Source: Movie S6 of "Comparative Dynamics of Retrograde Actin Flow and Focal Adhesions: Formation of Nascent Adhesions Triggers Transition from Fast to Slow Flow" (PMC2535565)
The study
The authors film cultured cells spreading on a surface. They follow the actin network, which moves from the cell edge towards the centre (retrograde flow), together with focal adhesions, the protein complexes linking the cell to the substrate. The paper distinguishes a peripheral zone, the lamellipodium, from a more central zone, the lamellum.

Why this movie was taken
It is an enlarged region at the edge of a spreading REF-52 rat fibroblast expressing YFP-paxillin, with no drug treatment mentioned. Single merged panel: enhanced phase contrast in grey shows cell morphology and the texture of the peripheral cytoplasm; YFP-paxillin in red marks focal adhesions. Phase images were taken every 5 s but fluorescence only every 20 s, so the red may update less often than the grey. Total time 1 min 40 s; field of view 16.3 × 12.5 µm. No clock or scale bar is visible in the frames examined.

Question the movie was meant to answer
How do the paxillin-marked adhesions and the phase-contrast features near the cell edge behave over time, and how are they related in position and timing?

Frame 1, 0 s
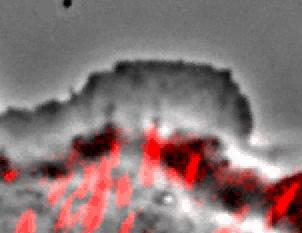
A spreading fibroblast pushes its edge outward by polymerising actin against the membrane, while the resulting network flows back toward the cell centre. In fibroblasts generally, membrane resistance and myosin II contraction drive that retrograde flow. Integrin adhesions, with paxillin as a scaffold protein, can couple the moving actin to the substrate, turning flow into traction and slowing it locally. The movie can test whether the adhesions move, grow or stay put as dense structures from the lamellipodium reach them, and whether they mark its rear boundary.

At this moment the REF-52 cell has extended a broad, fan-shaped lamellipodium, up to about 4 µm deep. Its phase-dark rim probably reflects dense or slightly lifted actin and membrane at the front. Almost no paxillin is concentrated within this sheet. Strong paxillin signal begins near its base, where elongated adhesions, many 1–3 µm long, point roughly toward the edge, as expected if they are aligned with tension. Irregular phase-dense patches lie along the same border, probably thicker folds or condensed actin; the weak, diffuse paxillin over some of them could be a soluble pool in thicker cytoplasm. A single frame cannot show whether the edge is advancing or whether these patches are moving inward.

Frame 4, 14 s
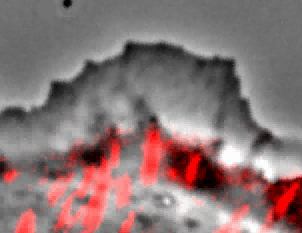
The fibroblast is protruding: actin assembly outpaces retrograde flow at the crest and the flank beside it, carrying the edge forward about 1 µm (roughly 6 µm/min, because the first image is held for two frames). Between the last two images the fine phase texture inside the sheet drifts toward the cell centre by 0.2–0.4 µm in 5 s (about 3–5 µm/min), while texture deep in the cell moves less than about 1 µm/min, so retrograde flow runs as the edge advances. The other flank advances less along its upper part, but its base spreads outward and ends in a small phase-dark ruffle. A thin radial rib, probably an actin bundle, also sharpens in that flank. The smooth front breaks into scallops, suggesting that actin assembly or membrane attachment varies locally.

The lamellipodium deepens from about 3.4 to 4.4 µm against a nearly fixed rear border, marked by the paxillin adhesions at its base. The paxillin image is not refreshed in this interval, so their stillness cannot yet be taken as grip on the substrate.

Phase-dark densities, perhaps condensed actin or folds, now lie within the sheet in line with two adhesions, and one sits against the central adhesion's distal tip. They cannot be traced back to the edge, so they may have formed in place. Behind the border, one phase-dense patch shrinks while others fade or change shape, so these structures are labile.

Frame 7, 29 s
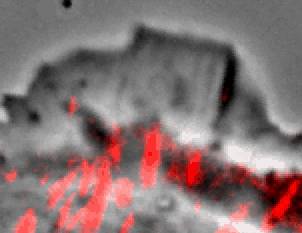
The fibroblast keeps protruding while starting new adhesions inside a sheet that was almost free of paxillin. The crest gains about 0.8 µm, and the flank that was already advancing gains more. The sheet's phase texture meanwhile keeps flowing inward at about 3–6 µm/min, and a dark spot near the edge moves inward about 0.4 µm in 5 s with it. A paxillin update at 19 s shows a streak about 0.8 µm long in the advancing flank, about 2 µm ahead of the older adhesions, and a fainter one near the opposite flank, lying on the radial rib that was already there. They are probably nascent adhesions recruiting paxillin onto clustered integrins, the second perhaps along an existing actin bundle. Their apparent stillness afterwards only reflects the sparse fluorescence sampling.

After the first streak appears, a phase-dark band condenses between it and the nearest established adhesion. Actin flow may be slowing and piling up between these anchors, shifting the rear border forward.

At the opposite flank, the rib darkens between 24 and 29 s into a heavy ridge over the faint streak, perhaps a buckled fold, though focus also changes here. Paxillin was therefore visible there before the ridge, but after the rib. Older phase-dense patches thin while their adhesions stay put.

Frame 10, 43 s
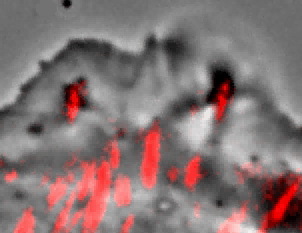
The fibroblast is building a new row of adhesions ahead of the old one. Both nascent adhesions have lengthened to about 2 µm, and their paxillin signal jumps in a single fluorescence update at 38 s, so the actual growth could have been gradual. The first extends mainly toward the edge (about 0.7 µm, against 0.3 µm inward), whereas the second extends mainly toward the cell centre, by about 1 µm along the line of its rib.

Phase-dense material gathers at both. Near the first adhesion, small dark spots consolidate into a cap around its distal half. At the opposite flank, the dark ridge shortens from its outer end by about 0.8 µm in 10 s and compacts there. Between the flanks, a density drifts inward about 0.7 µm in 10 s (roughly 4 µm/min), then stretches toward that second adhesion beside a faint new paxillin patch. This suggests that retrograde flow is being held up at the new anchors, probably condensing actin into an arc.

The band I read earlier as piling up between anchors has faded, so it was at best a transient border. Behind it, the diffuse paxillin also fades while the older adhesions hold.

The crest stops advancing, blurs and partly falls back, probably lifting as a ruffle, while both flanks keep spreading.

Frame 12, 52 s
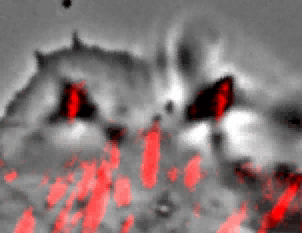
The fibroblast is now condensing the inward-moving network against its new adhesions. At the later-forming one, the outer end of the dark ridge retracts about another 0.5 µm, nearly all of it by 48 s, and then holds level with the adhesion's distal tip. The ridge merges with the density beside it into a wedge reaching the faint paxillin patch, and the wedge's inner side keeps creeping toward the cell centre. At the other new adhesion, the cap slides over the proximal half and splays sideways, as if flowing actin were draped around a fixed post, although the paxillin image is not refreshed in this interval and cannot show whether the post is truly fixed.

Another density thickens at an older adhesion's distal tip, and small spots appear near the central one. Together they form a broken line bridging the two new anchors, probably an emerging arc and a rear border shifting forward.

The first flank's front stalls and slips back up to about 0.4 µm, while a microspike extends. The crest and opposite flank blur and fold, probably lifting as ruffles, so adhesion is not yet securing all the new membrane.

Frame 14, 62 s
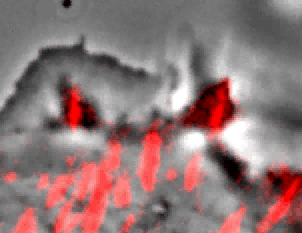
The fibroblast is reinforcing its new adhesions and joining the condensed material between them into a more continuous boundary. A paxillin update at 57 s shows both anchors stronger and extended toward the cell centre, by about 0.4 µm at the first and at least 0.5 µm at the second. They probably recruit more paxillin along the pull of the flowing actin, though the jump's timing reflects sampling.

At the second anchor, the dark wedge's outer end stays within about 0.3 µm of the distal tip while its inner side moves roughly 0.4 µm further inward, consistent with the adhesion holding up the flow without stopping it. Faint paxillin fills the wedge, either a soluble pool in thickened cytoplasm or loosely recruited protein.

Small densities settle at the central adhesion's tip, and the gaps toward both anchors darken. Beyond the second anchor, separate patches merge into a dark band toward the far adhesion. This strengthens the emerging-arc reading.

The first flank's outer side edges forward again by 0.2–0.3 µm, while its front toward the crest withdraws up to 0.9 µm beside the ruffles. Protrusion thus remains local, and a microspike drifts sideways along the edge.

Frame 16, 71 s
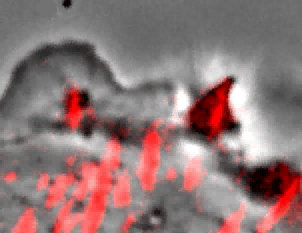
The fibroblast is losing its poorly anchored crest while protruding beyond the first anchor. The edge between the new anchors falls back by up to about 1.3 µm into a smooth concave bay, and the ruffles collapse toward the second anchor. Withdrawal stops at that anchor's distal tip, now a pointed corner, so adhesion probably pins the membrane against inward tension. The first flank's front meanwhile advances about 0.4 µm and absorbs the microspike.

At the first anchor, phase-dark densities slip inward along the paxillin streak by roughly 0.6–0.9 µm (4–6 µm/min), so it slows or diverts the flow without blocking it. Behind it they join the band running toward the second anchor's base and spreading outward past the first, strengthening the reading of an arc as the new rear border.

Beyond the second anchor, the dark band I took as strengthening the arc thins at its near end, while a large wedge compacts against the far adhesion; that link is still labile. Paxillin is not refreshed in this interval, so only the phase-dark material can be judged to move or stay.

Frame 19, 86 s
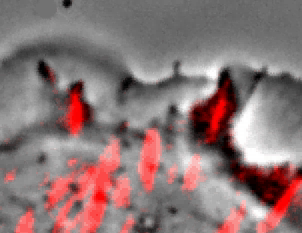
The fibroblast is starting another adhesion and re-extending its edge. A faint paxillin streak, first seen at 76 s, lies about 1.5 µm ahead of the first anchor. A phase-dark spot condenses at its outer tip by 81 s, then lengthens inward along it by 86 s. Here paxillin is detectable before the density, which suggests that the new adhesion gathers flowing actin, although a small unresolved condensation could have come first. A fresh dark cap also forms at the first anchor's distal tip.

The first flank spreads sideways by roughly 1 µm as its front blurs, perhaps lifting. The bay's withdrawal stops, and it puts out a microspike about 0.7 µm long. Beyond the second anchor, a thin sheet with a rib-like bundle extends, so the retreat was temporary.

The band between the anchors peaks at 76 s, then breaks into spots, so I overstated its stability as a rear border. The link from the second anchor to the far adhesion darkens again. Established adhesions stay put, outlasting the actin-rich densities that repeatedly form around them.

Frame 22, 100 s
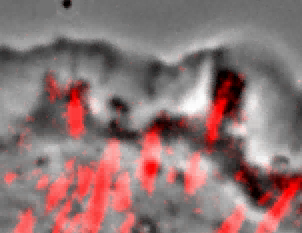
The fibroblast resumes protrusion across the whole front while its condensed network moves back to the new adhesions' bases. The bay refills by about 1 µm and its microspike is absorbed. The second anchor's pointed corner also moves forward about 1 µm, so that anchor stopped withdrawal without limiting outgrowth.

Against this advance, a density at the bay's corner travels inward about 1 µm in 14 s (roughly 4–5 µm/min), clear retrograde flow if it is one structure. The rib beyond the second anchor folds into it within 5 s. On its other side, the wedge slides to its base and, by 95 s, forms a dark band to the central adhesion's tip. The rear border is thus being rebuilt, though patchily, along the new adhesions.

A paxillin update at 95 s strengthens the second anchor's proximal half. The newest streak widens and its centre shifts inward by about 0.6 µm, with its outer end about 0.4 µm further back, while its dark tip disappears. This youngest adhesion therefore either slips with the flow or is rebuilt further back, unlike the two older anchors, whose outer ends hold. Paxillin again outlasts the density, suggesting that established adhesions are the stable posts around which flowing actin, probably, condenses and turns over.

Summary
A spreading fibroblast pushes its membrane forward by polymerising actin, while the network flows back and adhesions link it to the substrate. At 0 s the sheet was almost free of paxillin, and established adhesions marked its base. The edge advanced until about 29 s while phase texture in the sheet flowed inward at about 3–6 µm/min, against less than about 1 µm/min deep in the cell. At 19 s paxillin streaks appeared inside the sheet, up to about 2 µm ahead of the older row. From 38 s these anchors strengthened, and phase-dark material, probably condensed actin or folds, gathered on them. Between about 43 and 71 s the crest ruffled and fell back, leaving a bay between the anchors, while the first flank kept a forward edge. A third streak appeared at 76 s, and by 100 s the front had re-extended. After their early lengthening the two anchors kept roughly fixed distal ends as their paxillin extended inward, while densities moved past or between them at about 3–6 µm/min. By 100 s a patchy dark border joined their bases to the central adhesion, having moved forward mainly at the flanks.

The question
This movie answers it partly. Adhesions form ahead of the old row, and the two that mature stay in place, whereas phase-dark features move inward, merge and disperse. The youngest streak is an exception: it widens and its centre shifts about 0.6 µm inward by 95 s. The two kinds of structure meet repeatedly: densities cap the new adhesions (from 38 s), slip along one (71 s) and bridge their bases (62–76 s, rebuilt by 95–100 s). Paxillin was detectable before the dense dark material at all three: by 14 s at the first (19 s against 33 s), by about 10 s at the second (19 s against 29 s) and by about 5 s at the third (76 s against 81 s). At the second, a faint radial rib was already present by 10 s, so a thin bundle may have come before that adhesion. Another enlarged region of the study shows the same order, with a new paxillin streak first and a growing density around it afterwards. Fluorescence every 20 s limits timing, and phase contrast does not identify actin, although in another REF-52 cell of the study dark patches at the edge tend to coincide with bright labelled actin. Adhesions slowing the flow and setting a new lamellipodium–lamellum border is therefore supported, not proven. In a filament model of the lamellipodium, resistance at an adhesion can likewise gather crosslinked actin into arcs in front of it (PMC8553091).

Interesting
1. The first anchor lengthens outward by about 0.7 µm by 38 s. It then keeps its distal end nearly fixed while its proximal end moves inward by more than 1 µm in total between 19 and 95 s. Inward growth may follow the pull of flowing actin. The extension is fairly certain, the cause is not. Faster TIRF of paxillin and actin, with myosin II inhibition, would test it.

2. Membrane between the anchors withdraws and stops at the second anchor's tip (71 s), then passes it by 100 s. Adhesions may resist retraction without limiting protrusion. In other spreading REF-52 cells, lamellipodia typically paused at the distal end of filopodial shaft adhesions (PMC4167701), so passing the tip is not universal. Confidence is moderate, from one cycle. Traction microscopy, or laser-cutting an anchor during withdrawal, would test it.

3. A ring-shaped body behind the adhesions moves inward about 2 µm, mostly after 52 s, and another about 1 µm wide is visible beyond the second anchor at 100 s, where the membrane had ruffled. They could be macropinosomes, the second newly closed, but this is a guess. Fluid-phase dextran uptake with a membrane marker would test it.

